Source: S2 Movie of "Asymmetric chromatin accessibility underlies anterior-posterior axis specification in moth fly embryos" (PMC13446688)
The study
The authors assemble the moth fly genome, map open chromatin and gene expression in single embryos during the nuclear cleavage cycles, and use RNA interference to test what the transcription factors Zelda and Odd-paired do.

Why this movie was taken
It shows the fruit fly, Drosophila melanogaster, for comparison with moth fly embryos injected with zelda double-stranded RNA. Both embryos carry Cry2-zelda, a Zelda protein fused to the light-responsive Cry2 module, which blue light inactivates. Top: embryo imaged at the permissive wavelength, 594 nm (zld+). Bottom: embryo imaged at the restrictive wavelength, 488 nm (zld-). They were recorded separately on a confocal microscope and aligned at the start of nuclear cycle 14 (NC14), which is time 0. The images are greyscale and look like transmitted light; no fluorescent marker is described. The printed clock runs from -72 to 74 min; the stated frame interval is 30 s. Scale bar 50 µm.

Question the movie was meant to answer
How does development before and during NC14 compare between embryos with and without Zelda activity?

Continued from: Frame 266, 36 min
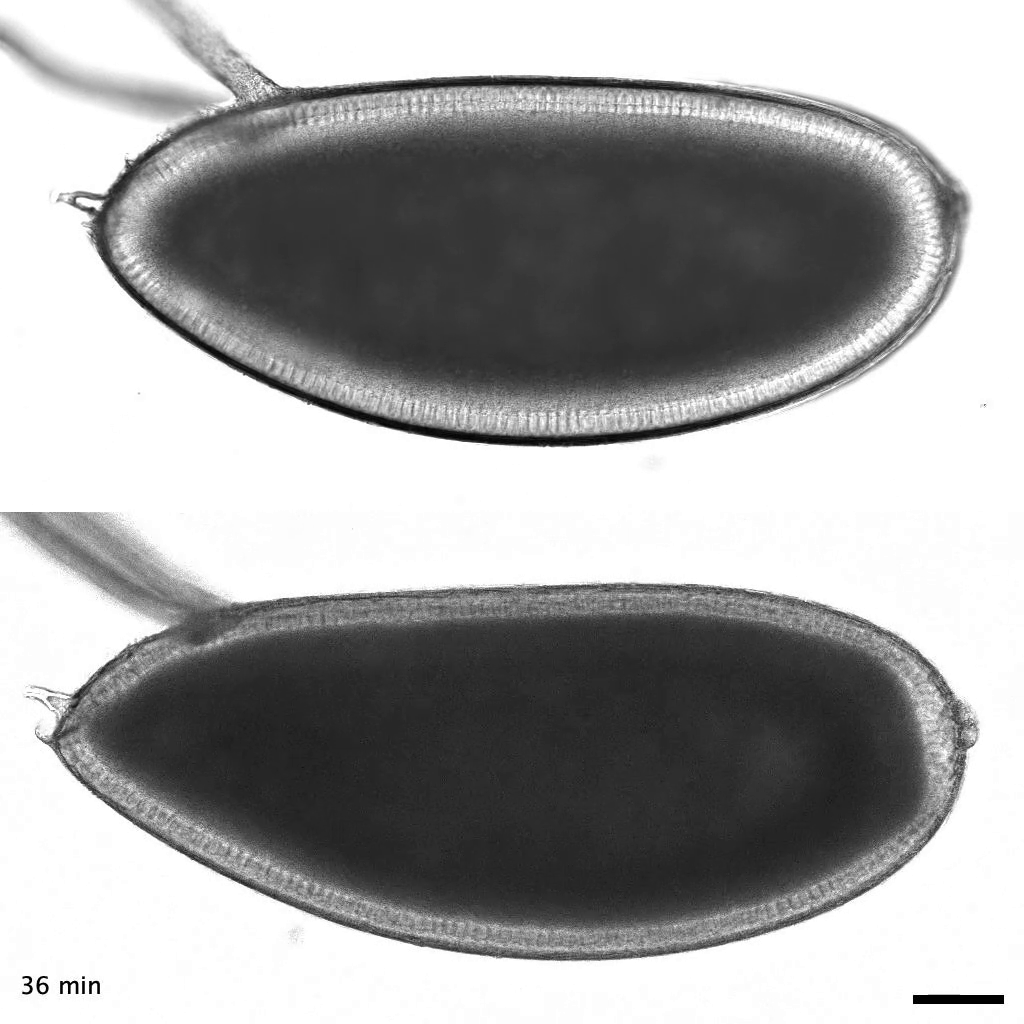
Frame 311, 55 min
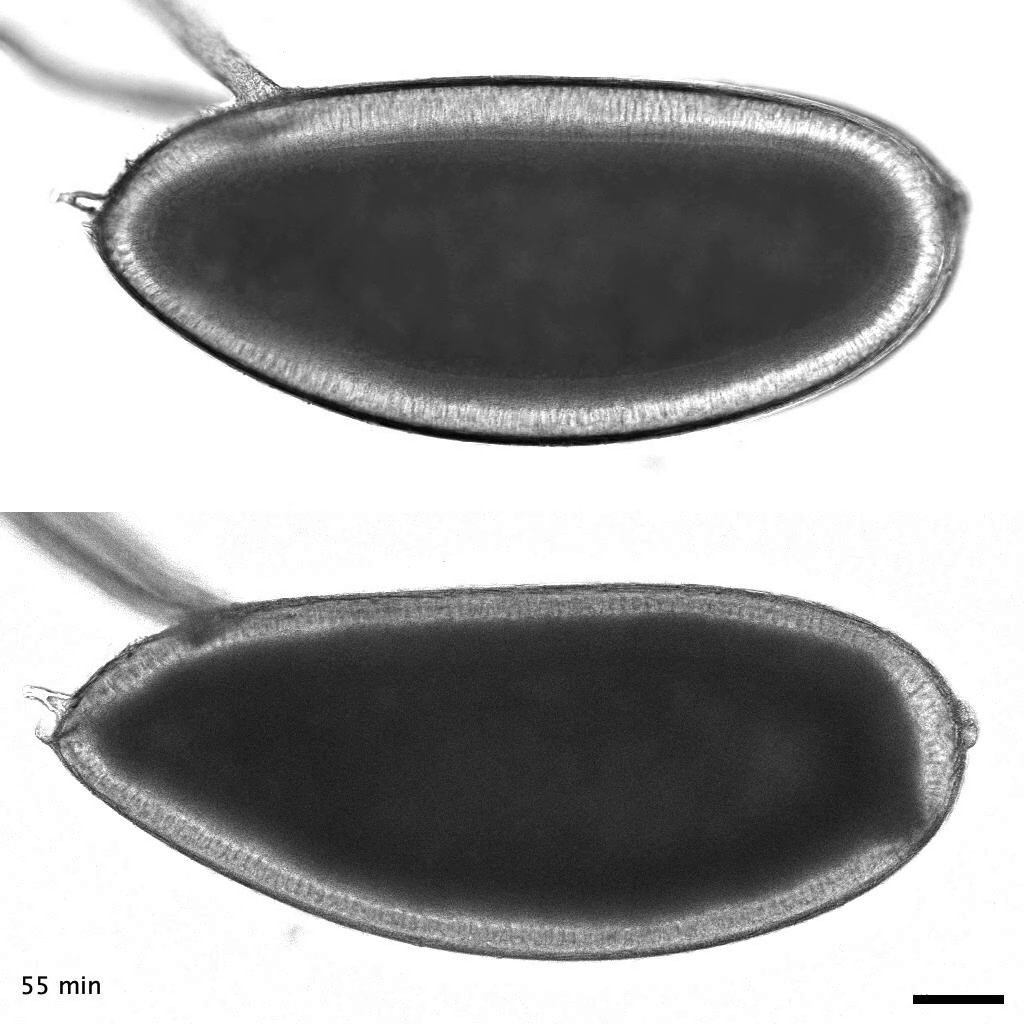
The zld+ embryo is in the fast phase of cellularisation, as deepening membranes turn the palisade into tall columnar cells. The furrow front passes the bases of the ventral nuclei at about 40-42 min and those of the dorsal ones at about 45 min, moving at roughly 1.1-1.5 µm/min, about eight times its earlier pace. The ventral front slows after about 50 min and lies about 32 µm below the surface by 55 min; the dorsal one is close behind at about 30 µm and still descending. The ventral lead matches the earlier ventral completion known in *Drosophila*. The clear cytoplasm is progressively taken into the cell layer.

The zld- embryo shows no comparable front, although its upright units still lengthen slowly on the ventral side, to about 15 µm. This supports failed or very weak furrow advance rather than a complete halt of nuclear elongation. Striping is again visible dorsally, so its earlier apparent loss there was probably poor contrast.

Its yolk edge stays flattened at the posterior, where the clear layer and its upright units are deepest, and from about 46 min a yolk corner reaches toward the posteroventral surface, interrupting the clear layer. Uneven cortical contraction or local failure of the basal actomyosin network could cause this; it does not resemble organised invagination. Neither embryo is visibly gastrulating.

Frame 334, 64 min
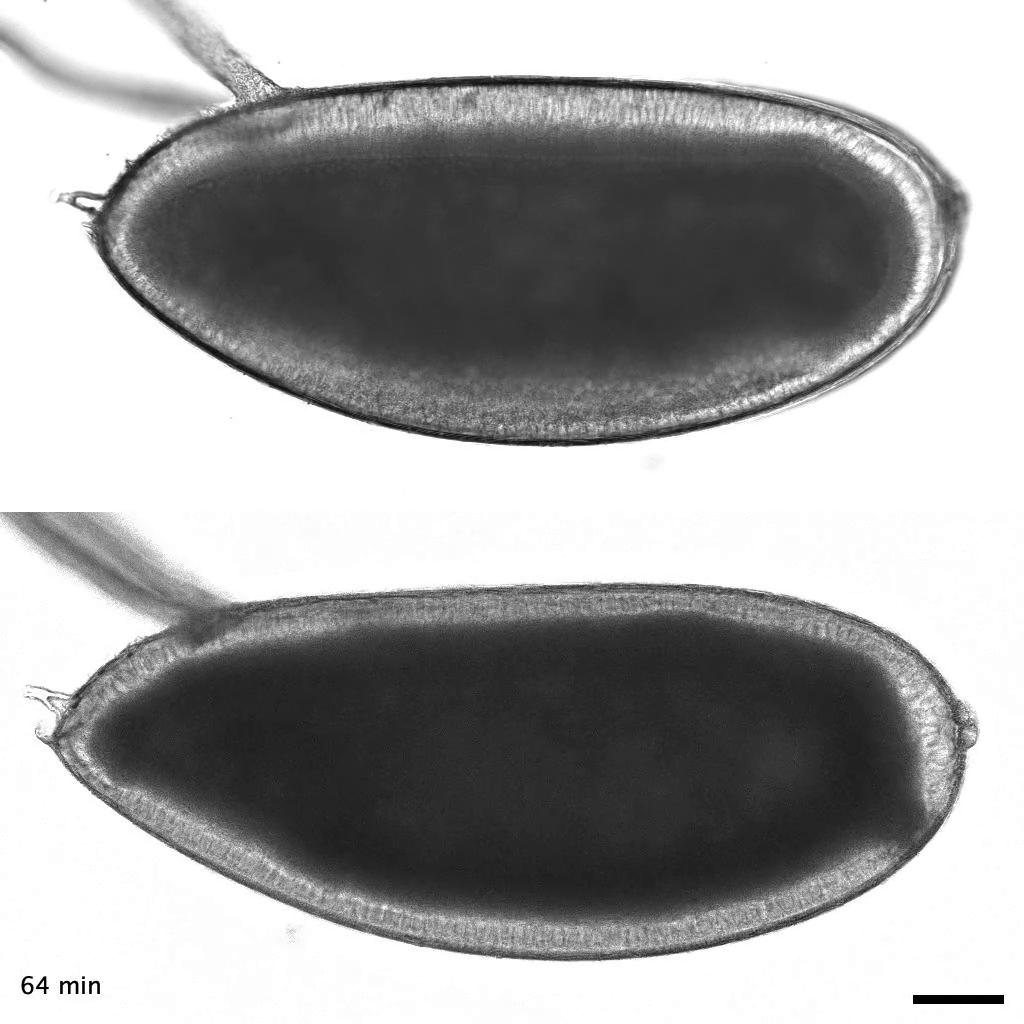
The zld+ embryo has completed enough of its epithelium to begin gastrulation, probably internalising its mesoderm through the ventral furrow. The ventral membrane front stops about 32 µm deep at about 55-57 min, while the dorsal one is still descending toward nearly 40 µm, so folding starts ventrally before dorsal cellularisation ends. The ventral columns lose their sharp striping from about 58 min, first clearly toward the posterior, where a sharp cleft line appears by 60 min. By 61-62 min a granular tissue layer extends into the yolk inside a thin outer row, which is distinct along most of the ventral side by 64 min. This fits invaginated mesoderm beneath ectoderm closing over the midline. In *Drosophila*, Twist and Snail drive this shape change through Fog/T48 signalling and apical actomyosin constriction, and Zelda helps activate both genes. The posterodorsal surface also draws slightly from the envelope at 64 min, perhaps an early posterior movement. Small dark dorsal spots could mark a starting cephalic furrow, but this is uncertain.

The zld- embryo keeps a single row of upright units and forms no second ventral layer. Its yolk develops another angular edge anteroventrally, suggesting uneven cortical or basal tension. Without Zelda-dependent patterning and cellularisation genes, it probably lacks a competent epithelium to fold.

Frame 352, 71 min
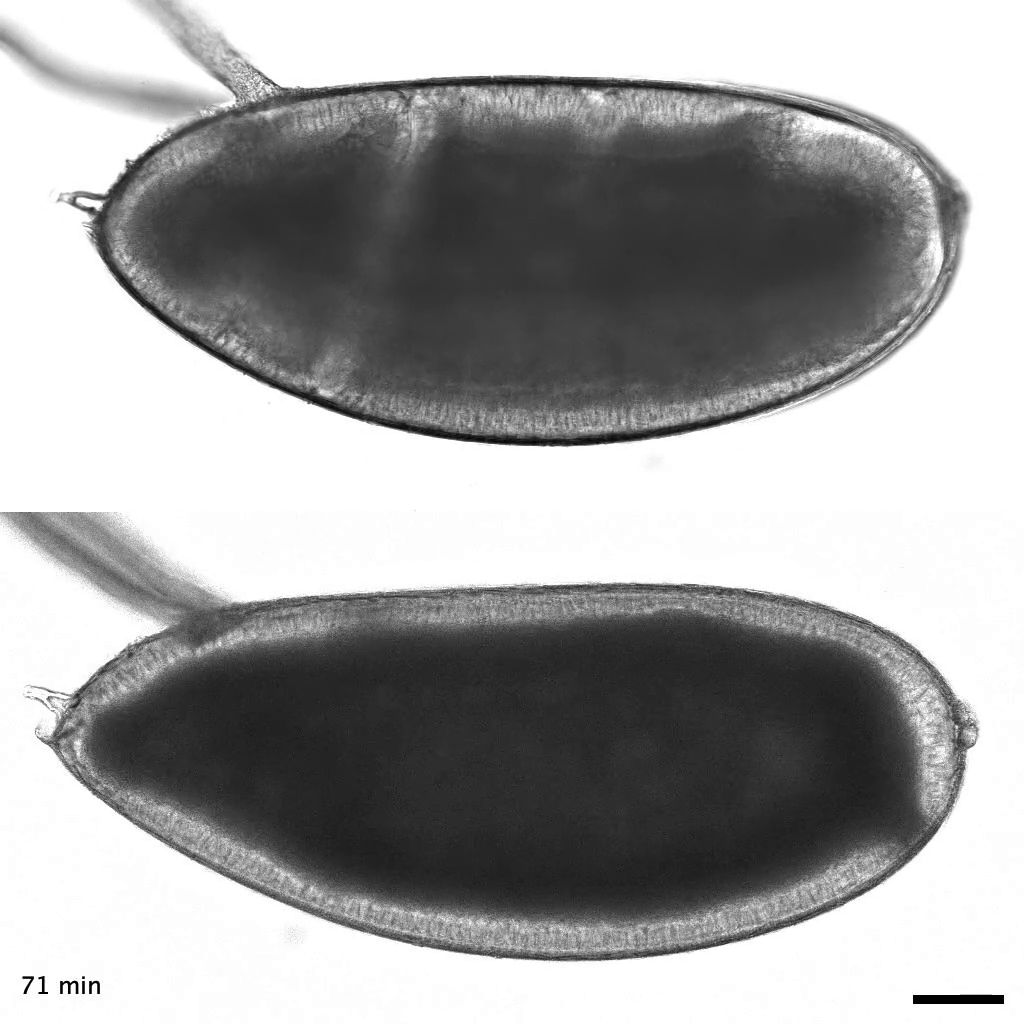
The zld+ embryo is now in full gastrulation, folding at several sites while its posterior epithelium begins to move. The dorsal notch seen at 64 min marks the cephalic furrow: a cleft deepens there from about 66 min, and by 70-71 min an oblique pale band links the dorsal and ventral folds. In *Drosophila*, Eve and Buttonhead position this furrow, and recent work suggests it absorbs compressive stress between head and trunk.

Posterodorsally, the epithelium thickens and tilts into the yolk, while a gap opens at the posterior pole. This fits posterior midgut invagination and early germband extension, driven by Fog-dependent apical constriction and cell intercalation. A smaller mid-dorsal indentation by 71 min is probably a dorsal transverse fold. Ventrally, upright columns sharpen again beneath a fading granular layer, consistent with ectoderm covering internalised mesoderm.

The zld- embryo stays essentially static, with short cortical units and no folds or posterior displacement, so its failure extends beyond the ventral furrow and no longer looks like a short delay.

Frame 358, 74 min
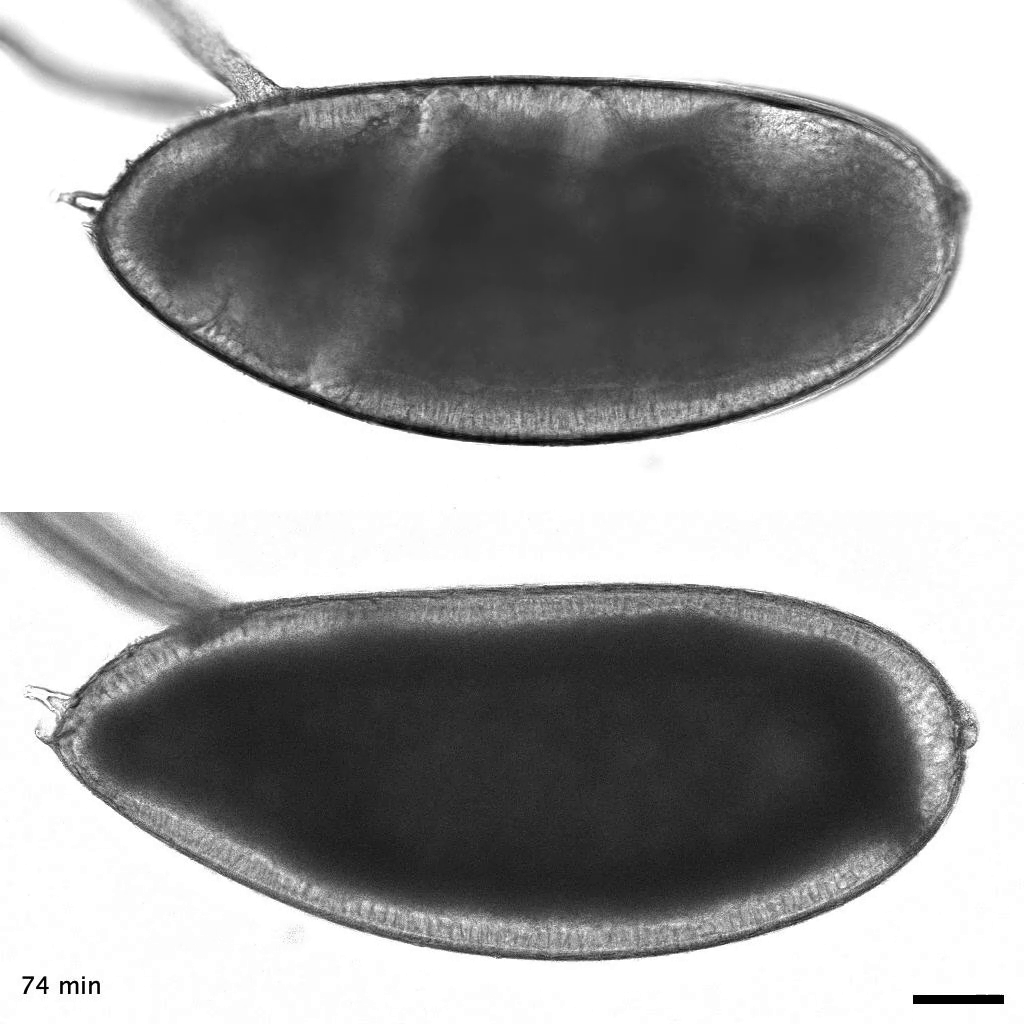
The zld+ embryo is advancing germband extension while its dorsal folds deepen. The fluid-filled posterior gap narrows and closes by about 73 min as epithelium refills the pole, and the posterodorsal tissue spreads deeper into the yolk. This fits ventrolateral ectoderm extending around the pole and pushing the midgut primordium dorsally and forward, though individual cells cannot be tracked. The mid-dorsal indentation deepens with tissue bulging into the yolk, strengthening its identification as a dorsal transverse fold; in *Drosophila*, basal shifts of adherens junctions initiate these folds. The cephalic furrow also curves further inward. An anteroventral cleft, only faint at 71 min, cuts sharply inward by 73-74 min and may be the anterior midgut invaginating.

The zld- embryo remains unfolded, with a single row of upright cortical units and an angular posterior yolk edge. Overall, cortical nuclear cycles, pole-cell formation and initial cortical polarisation proceed when Zelda is inactivated, with at most a few minutes' difference in NC13, whereas full cellularisation and gastrulation fail. This fits a handover from maternal supplies to Zelda-dependent transcription, within the limits of one embryo per condition and no shown light control.

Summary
A *Drosophila* embryo begins as a syncytium run by maternal supplies, then hands control to its own genes, with Zelda helping to open their enhancers. Both embryos form pole cells between about -55 and -44 min and clear yolk from the cortex. They then pass through the same cortical cycles. Probable NC12 lasts about 12 min in both, while NC13 lasts about 17 min in zld+ and 20 min in zld-. Both cortices form upright striped units by 18 min, probably as nuclei elongate.

They then diverge. In zld+ the clear layer widens by 18 min and a probable furrow front, visible from about 12-15 min, creeps at about 0.15 µm/min. It accelerates after 30 min to 1.1-1.5 µm/min, ventrally first, and reaches 30-32 µm by 55 min, leaving tall columns. Probable ventral furrow formation starts at about 58-60 min, followed by cephalic folding from about 66 min, posterior midgut invagination and germband extension. The zld- units lengthen only slowly, no front descends, its yolk edge becomes angular from about 46 min, and no organised fold appears by 74 min. This fits missing zygotic cellularisation and patterning products.

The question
The movie answers the question partly. It clearly shows that these two embryos differ at the tissue level: before NC14 they pass through similar steps (-28 min frame), and both start cortical striping (18 min), but only zld+ shows an advancing furrow front (36 min), builds tall columns (55 min) and folds (74 min). The 3 min difference in NC13 is measurable but cannot be assigned to Zelda from one embryo each. The cause of the later failure is also uncertain. The wavelengths differ, and no embryo lacking Cry2-zelda is shown under 488 nm light, so light damage is not excluded. Contrast alone is an unlikely explanation for the missing front. The moth fly comparison needs its own movie.

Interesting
1. The zld+ yolk edge moves inward to about 27 µm from the envelope ventrally and 23 µm dorsally by 18 min, while in zld- it stays near 18-19 µm, although the two were equal (about 18-19 µm) at -28 min. Basal yolk clearing may need early zygotic products. Confidence is moderate; image both genotypes, with light controls, at one long wavelength and measure the yolk edge.

2. The zld- yolk forms a corner toward the posteroventral surface from about 46 min, persisting to 74 min, beside a deep clear zone at the posterior pole. At least two moth fly zelda knockdown embryos in the companion movie also clear yolk from one pole. Local loss of basal actomyosin or uneven cortical tension could cause it. Confidence that it is real is high, but low for the cause and for its recurrence; film more embryos with red-labelled myosin and use laser cuts to test tension.

3. The zld- cortex shows no further mitosis-like blurring from 3 to 74 min, so the NC14 pause may hold with little Zelda activity, perhaps through Zelda-independent or residual Cdc25 control. Confidence is low to moderate; track far-red histone and measure Twine and Tribbles levels.

